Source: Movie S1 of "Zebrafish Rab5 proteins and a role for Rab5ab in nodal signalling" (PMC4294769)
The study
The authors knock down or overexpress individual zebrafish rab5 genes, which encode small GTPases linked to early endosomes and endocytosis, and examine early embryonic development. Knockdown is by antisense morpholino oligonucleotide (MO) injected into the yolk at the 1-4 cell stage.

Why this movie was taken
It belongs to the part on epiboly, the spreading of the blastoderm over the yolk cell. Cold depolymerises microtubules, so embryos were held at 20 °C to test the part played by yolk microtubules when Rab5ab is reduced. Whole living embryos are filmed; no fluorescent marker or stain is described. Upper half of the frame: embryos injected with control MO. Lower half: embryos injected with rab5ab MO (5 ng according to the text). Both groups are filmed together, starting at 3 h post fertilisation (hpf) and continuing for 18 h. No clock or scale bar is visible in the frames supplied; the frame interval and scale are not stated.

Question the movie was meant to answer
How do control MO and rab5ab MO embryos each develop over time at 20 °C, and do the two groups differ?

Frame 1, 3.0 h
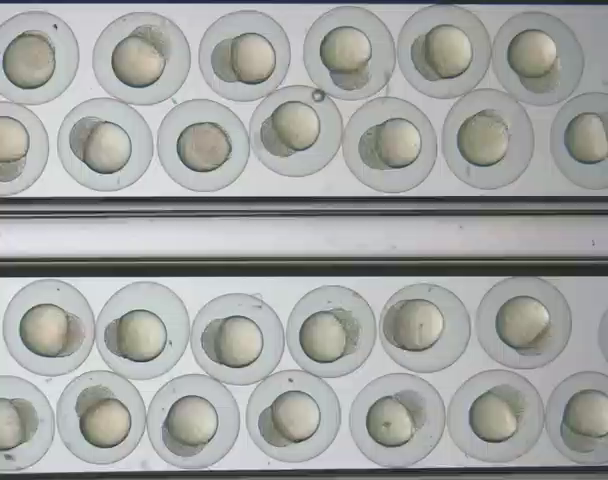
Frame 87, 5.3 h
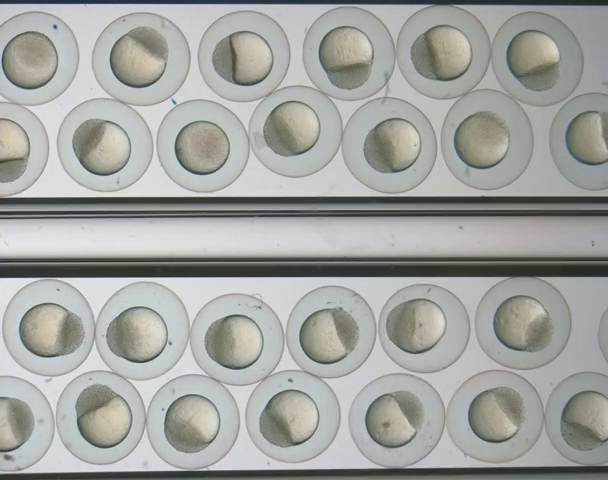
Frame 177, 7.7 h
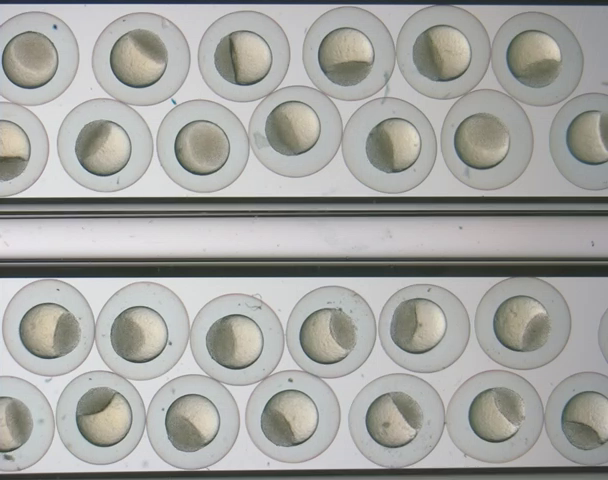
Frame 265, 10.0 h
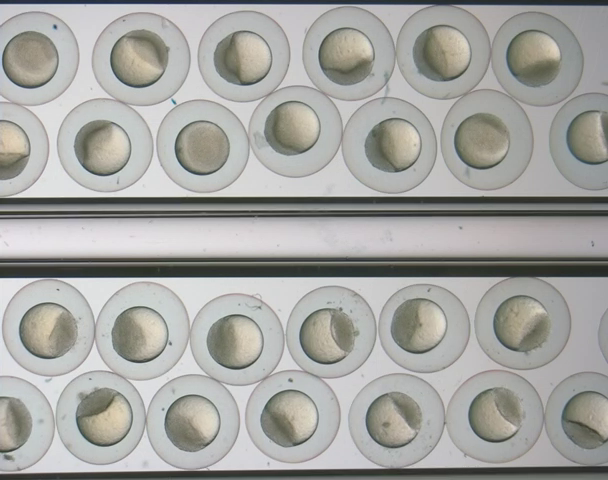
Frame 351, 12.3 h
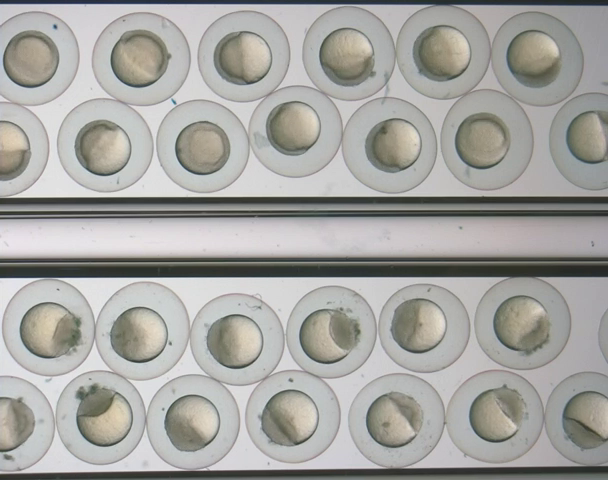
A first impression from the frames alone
Cold stretches the stages before 50% epiboly far more than late epiboly. Seen: controls dome only from about 8.5 h, have margins at about half way at roughly 12.5-14.5 h, then cover most or all of the yolk by about 19.5 h. Established: at 28.5 °C dome is near 4.3 h, 50% epiboly near 5.3 h and closure near 10 h, and the standard temperature rule predicts a roughly uniform slowing of about 1.9-fold at 20 °C. Inference: blastula to dome takes about 5 h instead of about 1 h, and dome to 50% about 4 h or more instead of 1 h, while 50% to near closure takes about 5-7 h instead of 4.7 h. Doming and early thinning, where yolk microtubules are thought to act, may be unusually cold-sensitive, while late actomyosin-driven closure is not. Gradual microtubule recovery in the cold, or a chamber that warmed during filming, are alternatives.

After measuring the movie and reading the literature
Chilled fish embryos slow most before mid-epiboly
In one film of zebrafish embryos at a stated 20 °C, the few control embryos that could be staged took proportionally longer to reach the half-way point of covering the yolk than to finish, but with no temperature record or warm control film the cause is untested.

The tests this idea most needs cannot be run: there is no warm control film, no temperature log and no view of microtubules. What can be tested is whether the control embryos spend an uneven share of the film on different stages.

They do, in the few that can be staged. There are 13 controls in frame. Six of seven scorable ones dome by frames 191-221, and one, e6, later. The margin reaches half the yolk at frames 351, 357 and 391 in the three that could be tracked. A shield-like thickening appears at about 311-361 in three, and closure comes at about 571-641, latest in e4 and e6. Compared with standard stage times, the part before half epiboly is slowed about 2.7 to 4 times more than the part after it in three of three embryos. Dividing at shield instead, which is less sensitive to viewing angle and to the normal pause at 50%, the figure falls to 1.65 and 2.1 in the two embryos with both marks. The late closers would pull it towards 1.5. So the direction stands, but 'far more' depends on the landmark.

Absolute hours are weaker still. The file spread over 18 h does not match the times printed on Fig. 7, whose panels are stills from this film. Matched by eye, they give 0.0224 h per frame and an end at 18.2 hpf. On the 18 h clock the late stages run at about 1.7-fold slowing, near the standard expectation for 20 °C; on the figure clock 1.4-fold, as if near 24 °C. Warming during filming is therefore a serious rival, and neither clock can dismiss it. The images are regularly placed in the file and the field is steady, which rules out splicing but says nothing about temperature.

The microtubule idea is the least supported. Embryos are already slowed about threefold before doming, so the delay is not confined to the movement that yolk microtubules are thought to help.

The paper says only that cold controls show some delay; its stills hold the timing without comment. The nearest result I opened is in medaka, which lingers in blastula stages at its coldest temperatures, while zebrafish in that study slowed linearly and died below 23 °C. Frog and fly stages also scale unequally. My searches found no zebrafish timetable at 20 °C.

What remains is a modest, uncontrolled timing asymmetry in two to three embryos of one film: a zebrafish case of a known kind if the chamber was constant, and an artefact if it warmed.

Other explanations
1. Chamber or room warmed during filming (about 30%). FOR: on the Fig. 7 clock the late rate, about 1.4x, is what the standard equation gives near 24 °C, not 20 °C (1.9x); no temperature control or log in the Methods passages read. AGAINST: no direct sign; steady background and rails do not measure temperature; on the 18 h clock the late rate, 1.7x, is close to 20 °C. Not excluded.
2. Staging, landmark or starting-age error as the whole cause (about 15%). FOR: few scorable embryos, divider-dependent size, recalled reference times, late closers e4 and e6. AGAINST: a uniform slowing would need a starting age near 0.9 h equivalent, but frame 1 shows a high, many-celled blastoderm.
3. Specific cold sensitivity of yolk microtubules in doming and early epiboly (about 8%). FOR: the paper's rationale; slow margin advance between 28 and 53% in e3. AGAINST: the interval before doming is also slowed about 3-fold; no microtubule imaging.
4. Uneven acquisition (about 2%). AGAINST: regular image cadence and a near-straight fit to four Fig. 7 times, though those labels may have been calculated from frame number.
5. Control MO delay: 28 °C control-MO siblings are said to have developed normally; unlikely.

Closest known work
Nearest: PMC10703695 (opened, passages). Same: cold stretches blastula stages disproportionately, in medaka. Differs: zebrafish there slowed linearly, below 23 °C lethal. Left as new: only a possible zebrafish case near 20 °C, in one uncontrolled film.
PMC8377445 (opened, passages): frog and fly intervals have different temperature scaling and depart from Arrhenius at extremes; no fish, no epiboly.
PMC12755749 (opened, passages): zebrafish 26 versus 28 °C; quotes the linear Kimmel equation, built on 25, 28.5 and 33 °C, so 20 °C is extrapolation.
PMC6031339 (opened, passages): timer assuming linear rate with temperature.
Not opened, search listing only: PMC4670008 (fly timing uniform with temperature, not with oxygen); PMC12912265 and PMC8585776 (yolk cytoskeleton and Rab5ab in epiboly).

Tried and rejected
Splicing or uneven image cadence: not found. Drift and lighting: negligible. Automatic margin tracking worked in 3 embryos and past 65% only in e8; e4's margin was visible on one side only, and closure was scored by eye. Pooled folds mixing embryos: discarded. Starting-age correction and the shield divider shrink the asymmetry but do not remove it. Early frames are too compressed for cell counts. Knockdown embryos die, so they offer no late comparison.

